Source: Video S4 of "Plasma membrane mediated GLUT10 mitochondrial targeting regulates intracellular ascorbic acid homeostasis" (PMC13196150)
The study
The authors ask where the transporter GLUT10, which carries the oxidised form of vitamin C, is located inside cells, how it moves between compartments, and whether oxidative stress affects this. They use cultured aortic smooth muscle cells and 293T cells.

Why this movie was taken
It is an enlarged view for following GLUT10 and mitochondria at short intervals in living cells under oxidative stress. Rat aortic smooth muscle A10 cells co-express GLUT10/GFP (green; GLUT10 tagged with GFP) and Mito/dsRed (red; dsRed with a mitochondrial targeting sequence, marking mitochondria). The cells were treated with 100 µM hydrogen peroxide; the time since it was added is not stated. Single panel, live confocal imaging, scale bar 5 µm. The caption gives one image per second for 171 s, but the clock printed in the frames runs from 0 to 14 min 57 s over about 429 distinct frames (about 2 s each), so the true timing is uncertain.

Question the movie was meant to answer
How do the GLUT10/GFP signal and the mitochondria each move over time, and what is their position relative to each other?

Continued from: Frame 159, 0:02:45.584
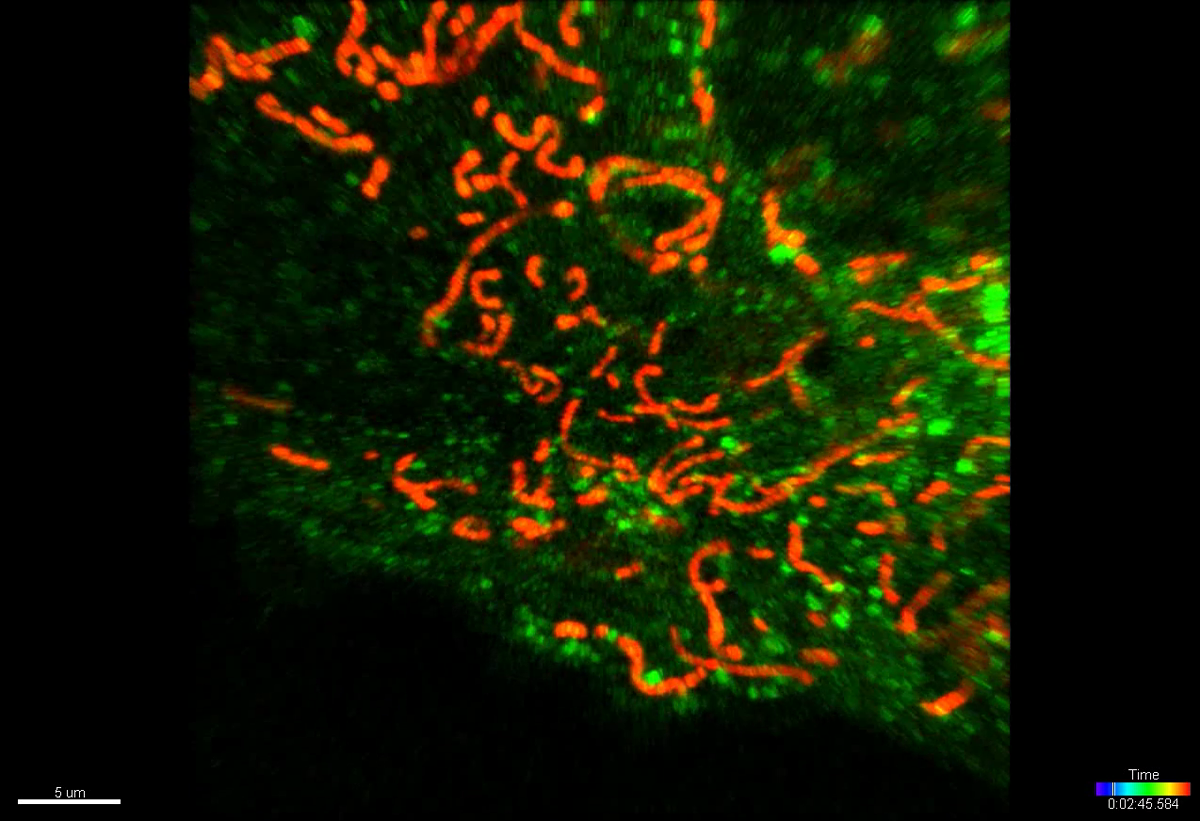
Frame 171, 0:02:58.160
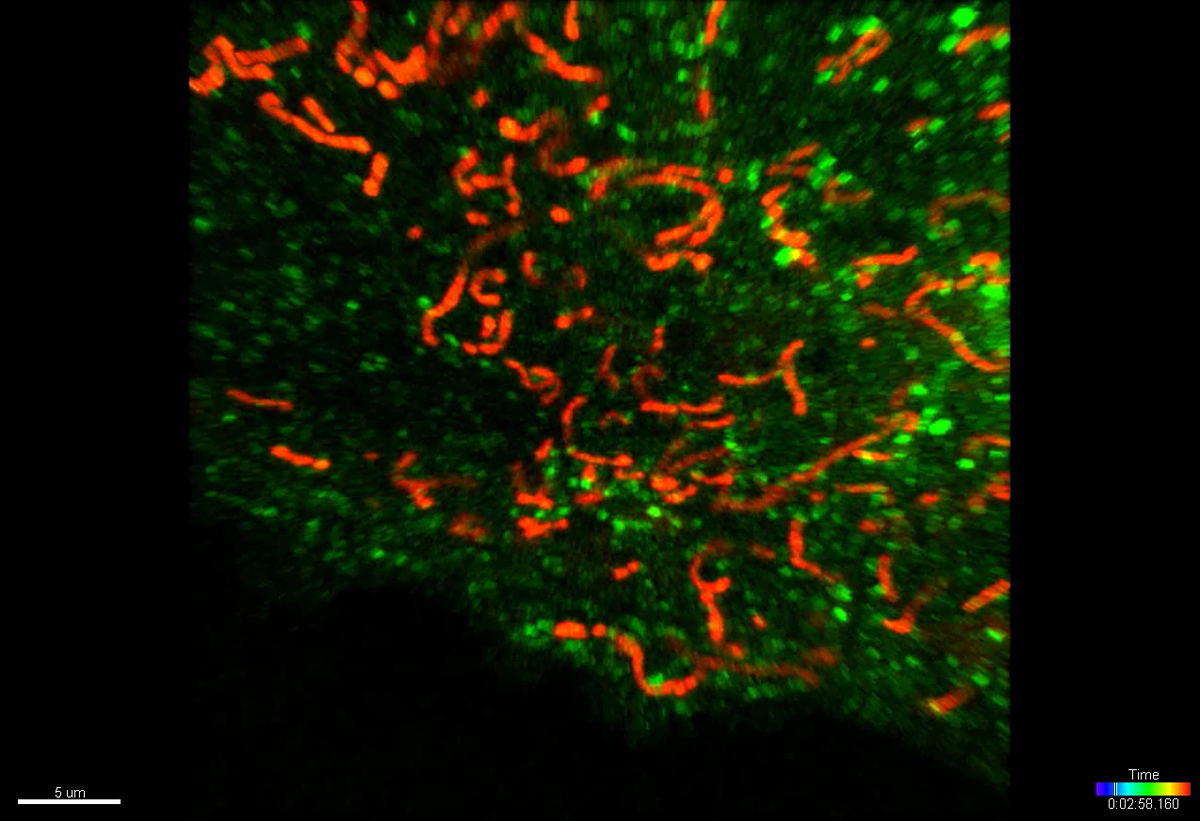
The optical section is moving through a cell whose mitochondria mostly hold their positions. Mitochondria and GLUT10 bodies over the nucleus sharpen steadily as several central and marginal tubules dim, so the apparent shortening of the long diagonal mitochondrion is not good evidence of division. One mitochondrion resolves into a continuous three-armed junction while the dark round space beside it disappears, as expected if they lie at different depths; this need not be new fusion.

The two fission candidates remain unproven. In the central group, the curled piece and lower stem stay apart, which favours a real break. A nearby hook first separates from its flat rod, then fades while the rod stays sharp, so depth could account for that gap.

The large GLUT10 body stays against its short mitochondrial cluster throughout, further supporting tethering or confinement. The body in the cup-shaped mitochondrion's angle dims with its surroundings but stays in place to the end, so this pairing also lasts. Small GLUT10 carriers keep rearranging, with no demonstrable transfer into mitochondria.

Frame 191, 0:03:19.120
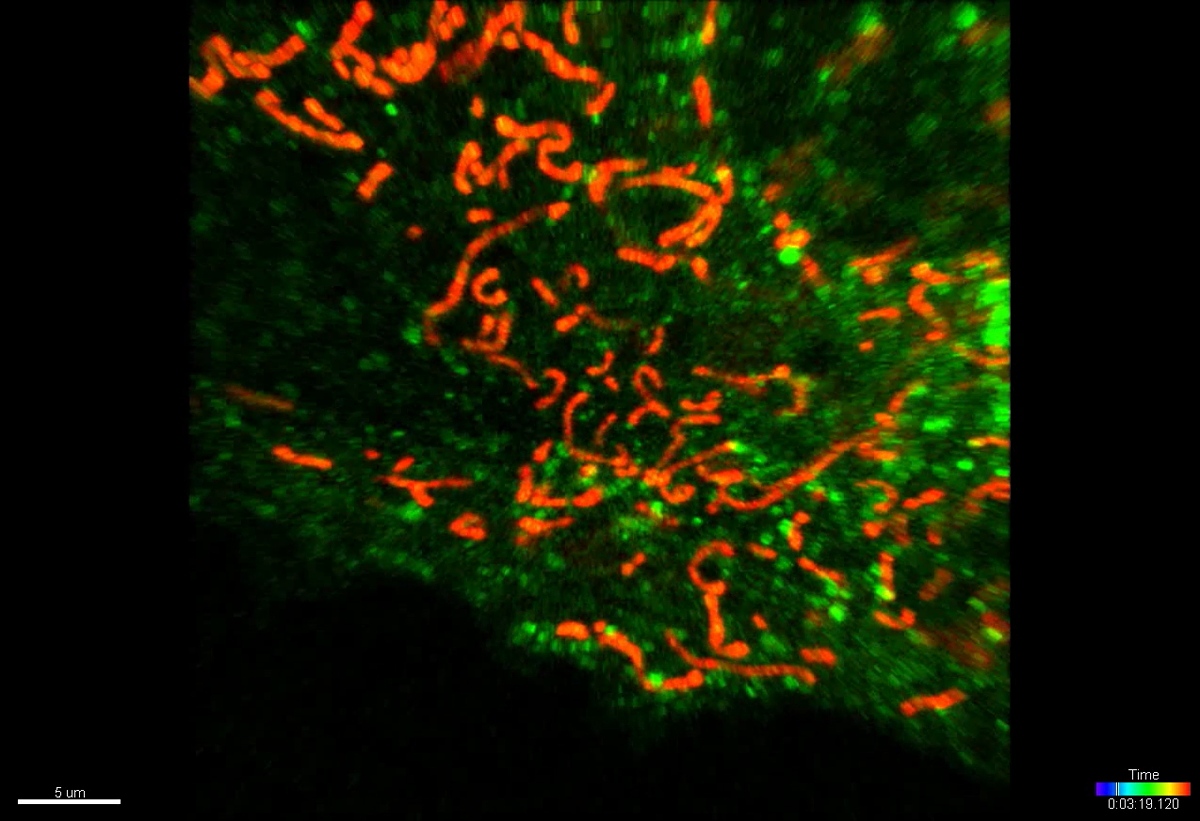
Mitochondria in the centre of this cell come back into focus as those over the nucleus blur, so much of their apparent growth is recovered depth. A faint upper-group tubule is continuous again, as is the inner end of the long diagonal mitochondrion, supporting the view that it had not divided. The hook that faded from the central group also returns, its lower end now meeting short neighbouring pieces, which weakens it further as a fission candidate.

Local reshaping continues. The three-armed mitochondrion shortens its upper arm gradually, then late on its side arm curls into a hook. Cytoskeletal pulling is possible, but so is tilt. In the upper group, a short terminal piece draws away from its rod while both stay sharp, so this is probably a real separation, though the earlier gap was already narrow.

The large GLUT10 body stays against its short mitochondrial cluster. Another appears at the tip of a central tubule and remains there for about 10 s. This fits docking, but focus could have revealed an existing contact; no transfer is shown.

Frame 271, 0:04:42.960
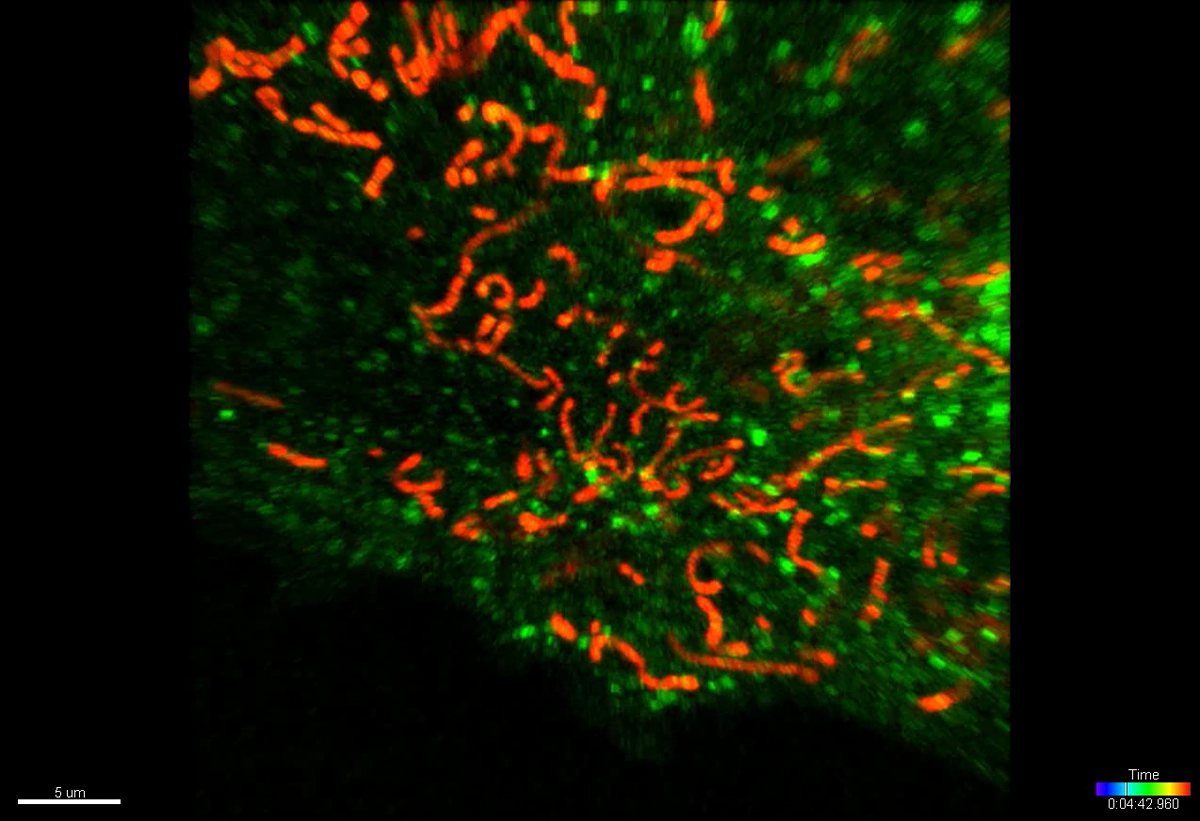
The mitochondria in this cell keep bending while GLUT10 bodies stay close to particular ones. The three-armed mitochondrion first loses its hook and straightens into a wavy rod, then over the second half coils into a loop with a trailing arm. The branched mitochondrion toward the cell margin folds into a compact, hooked form, probably real cytoskeletal bending. The long diagonal mitochondrion holds together for the first half; its inner part then resolves into side-by-side strands, and by the end its pieces no longer join clearly. Folding, overlap or focus could explain this as well as fission.

The short mitochondrial cluster regroups into a cup that spreads wider but hardly shifts, while its large GLUT10 body ends about a micron farther out. Most of that move comes in one step at about 4:26, under the cup from its middle toward its outer end, so the body slides or hops along its partner rather than riding with it. In the upper group, a tubule straightens alongside the arched mitochondrion, and GLUT10 spots persist where the group's wavy tubule meets it. The GLUT10 body at the central tubule's tip separates slightly but stays within about a micron. No GLUT10 transfer is shown.

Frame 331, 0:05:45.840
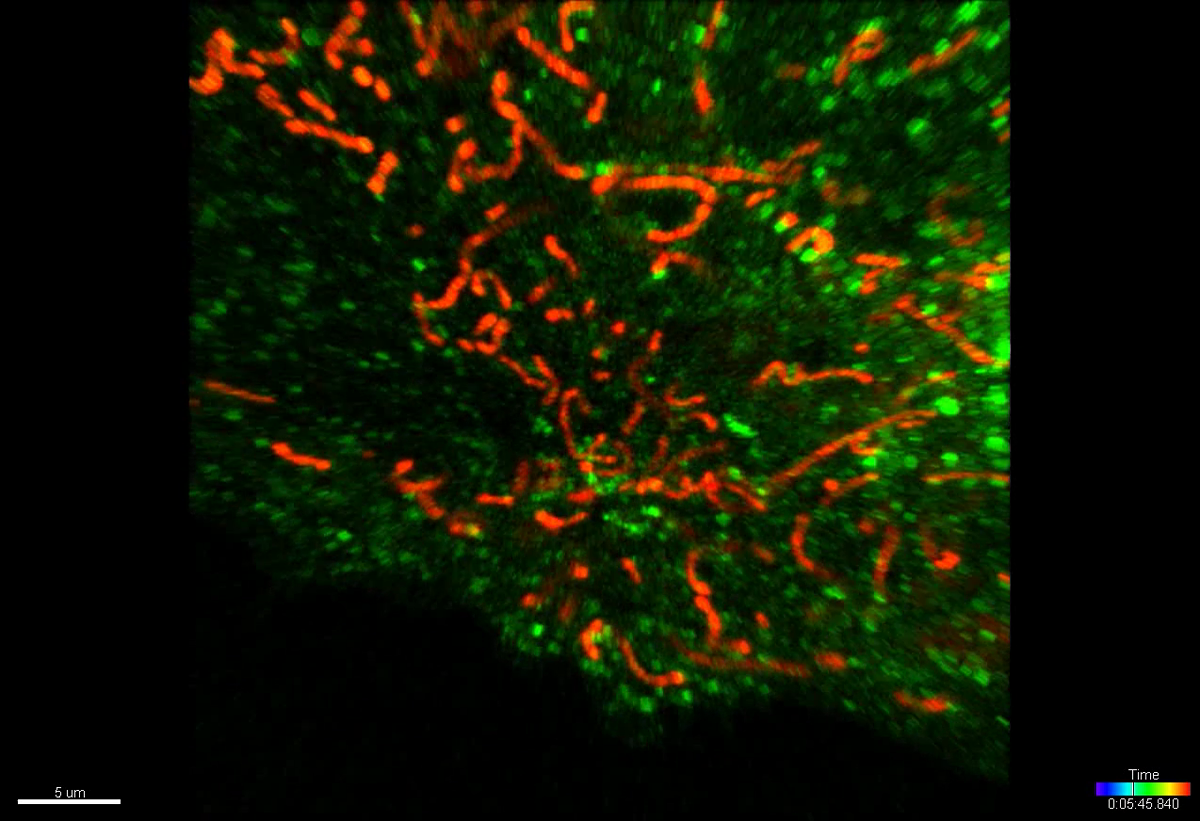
The mitochondria are bending reversibly rather than breaking down steadily. The coiled, formerly three-armed mitochondrion opens gradually through the middle of the interval and ends as a long wavy tubule, so its loop was a reversible fold. In the upper group, the curved tubule smooths into a broad arch, then late on shows a three-armed junction. Bending by cytoskeletal forces could explain these changes, though the junction may be a depth effect. The long diagonal mitochondrion again reads as one straight tubule over most of its length, which weakens the earlier fission reading.

At the lower margin, a hooked end now looks separate from the rest of its mitochondrion. About 10 s earlier, GLUT10 overlapped that end; the overlap is then lost, so it could be brief contact or stacking and is not evidence of a role in division.

GLUT10 bodies remain against the short cluster as it curls further, now partly within its concavity, again favouring tethering. The central GLUT10 body becomes elongated beside rearranging tubules, with no demonstrable transfer.

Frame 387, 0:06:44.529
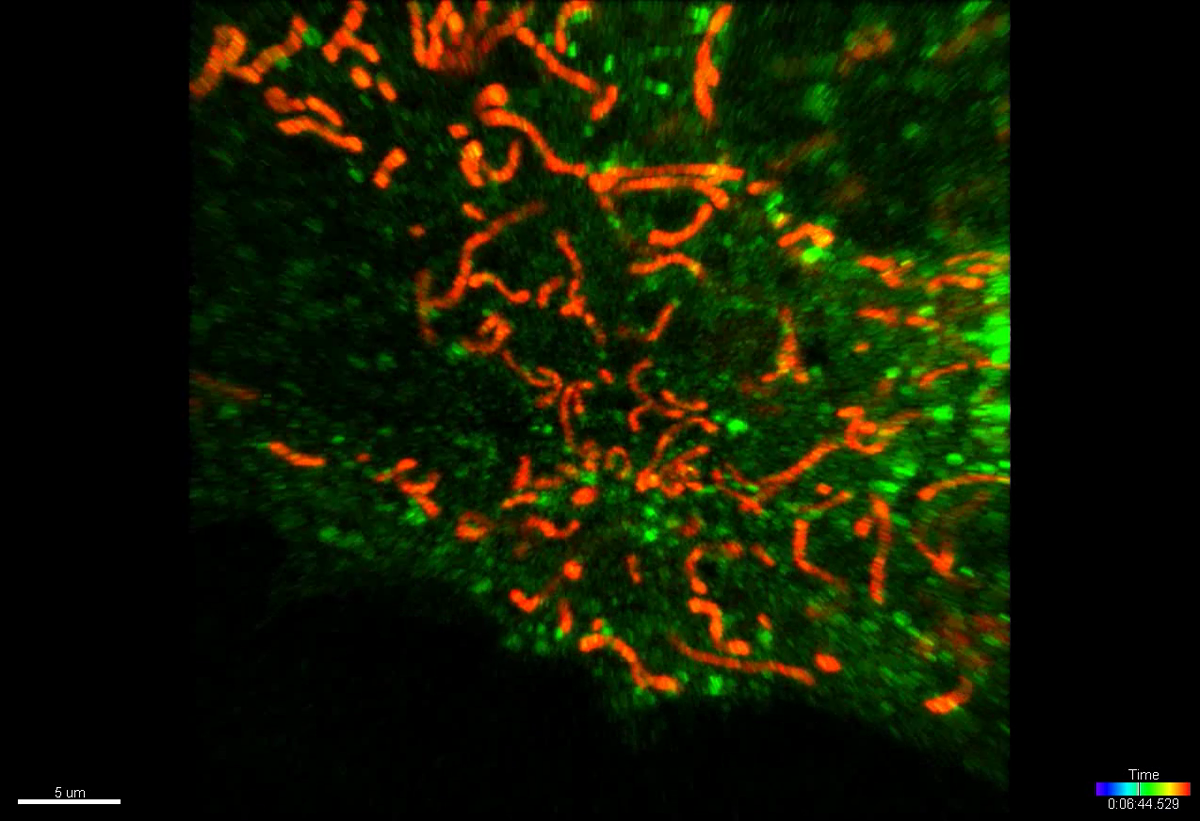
The mitochondria keep refolding, and one in the upper group probably divides. Its side arm, joined at a three-way junction at first, parts from the main tubule by about 6:15 and stays apart as a U-shaped piece while both remain sharp, though two overlapping mitochondria sliding apart would look similar. The formerly coiled, wavy mitochondrion raises a side arm about three microns long between about 5:56 and 6:06, then slowly draws in its base, so its three-armed shape returns. GLUT10 spots sit in the bend, on the line the arm then takes, for several seconds before it appears. Both may follow one microtubule or ER strand, or an existing arm may tilt into focus.

At the lower margin, the hooked end is continuous with its tubule again, so my earlier reading of a separate end was probably a fold or depth effect. GLUT10 overlaps this region again midway, without lasting.

The short mitochondrial cluster opens from a cup into a bent rod, yet its large GLUT10 body stays against it, which favours attachment over trapping in the cup. The central GLUT10 body stays within about a micron of its tubule tip. No transfer is visible.

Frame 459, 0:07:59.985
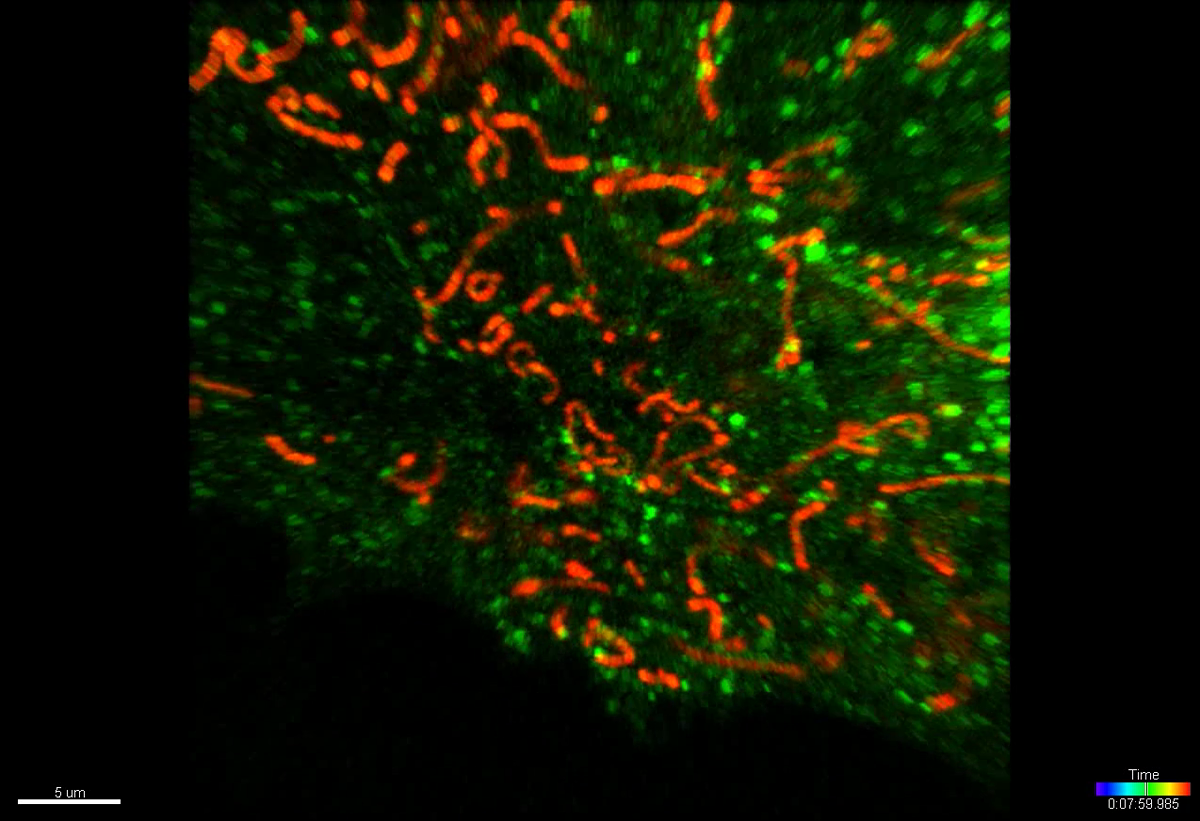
A three-armed mitochondrion, probably the one that kept refolding earlier, sends a thin tubule up to the short mitochondrial cluster. It elongates by about 7:22, seems to meet the cluster by 7:35 and stays linked to the end, while its spread base draws into a compact knob. Motor pulling on one end could thin it this way. The lasting link is a fusion candidate, but shared dsRed cannot distinguish fusion from end-to-end contact, and focus may have revealed part of the tubule.

The cluster's large GLUT10 body stays attached, so it now sits near this meeting point. GLUT10 also overlaps the knob late on, fitting contact or stacking rather than demonstrated transfer.

In the central group, tubules bend into a near-closed loop while the nearby GLUT10 body persists. Further up, a side arm gives way to a ring and a short rod, and at the lower margin a tubule curls into a ring apart from its outer piece. Both could be fission, though the late focal shift leaves the marginal gap less certain.

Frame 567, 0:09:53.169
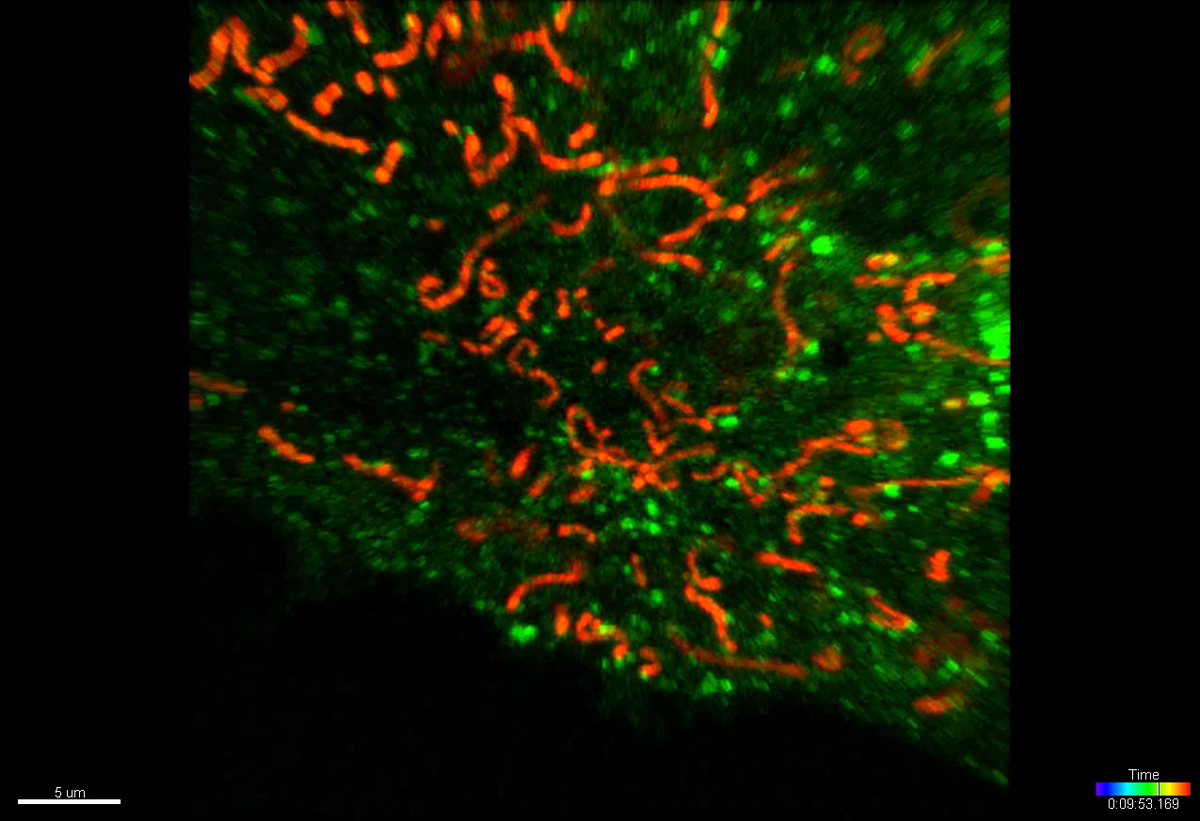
The large GLUT10 body comes away from the short mitochondrial cluster it has accompanied since the start. They still touch at about 8:35; from about 8:42 a gap opens, bridged at 8:56 only by a smaller GLUT10 spot, and by the end they lie roughly a micron apart. So any tether was releasable, and I overstated its permanence. The cluster dims later, so an out-of-focus link is possible. The thin tubule below it now bows, with a gap at its upper end, which weakens the fusion candidate. GLUT10 bodies stay around its lower end.

In the upper group, an arched mitochondrion meets the tip of a diagonal rod by about 8:56 and stays joined to it, a better fusion candidate, though end-to-end contact would look similar. Nearby, a short rod climbs about two microns to touch the same network, then leaves and curls by 9:34, fitting motor-driven transport and brief contact.

The central group's loop opens into branches, and its GLUT10 body keeps beside one branch tip. No transfer of GLUT10 is visible.

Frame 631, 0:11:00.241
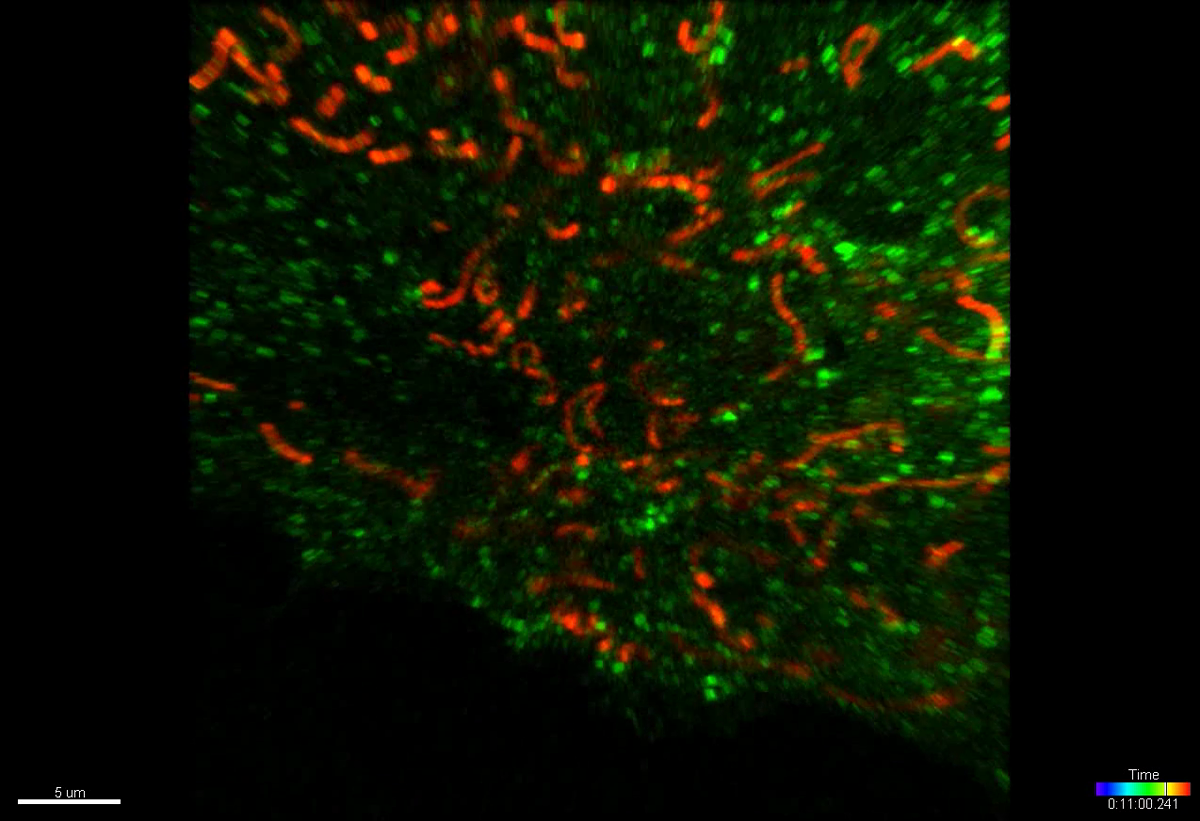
Mitochondria keep refolding while GLUT10 bodies differ in how closely they follow them. The large GLUT10 body that left the short mitochondrial cluster travels about 1.2 µm farther outward between about 9:55 and 10:22, then holds still as nearby pieces sharpen into an inverted V by about 10:37. This supports real release rather than a link lost from focus, though an arm of the V ends within about a micron of it. The thin tubule below stays separate at its upper end, and a GLUT10 body keeps to its lower bend while a foot appears beyond it, fitting a side attachment.

A looped mitochondrial end narrows from about 10:26 and opens into a nearly straight tubule, so the ring was probably a reversible fold. The arched mitochondrion still meets its diagonal rod but bends more sharply there, keeping fusion possible.

Near the GLUT10-rich area beside the cluster, a curved mitochondrion appears by 10:49 and overlaps GLUT10. This could be contact or stacking; no transfer is shown. Late dimming of central and marginal mitochondria is probably focal, not loss.

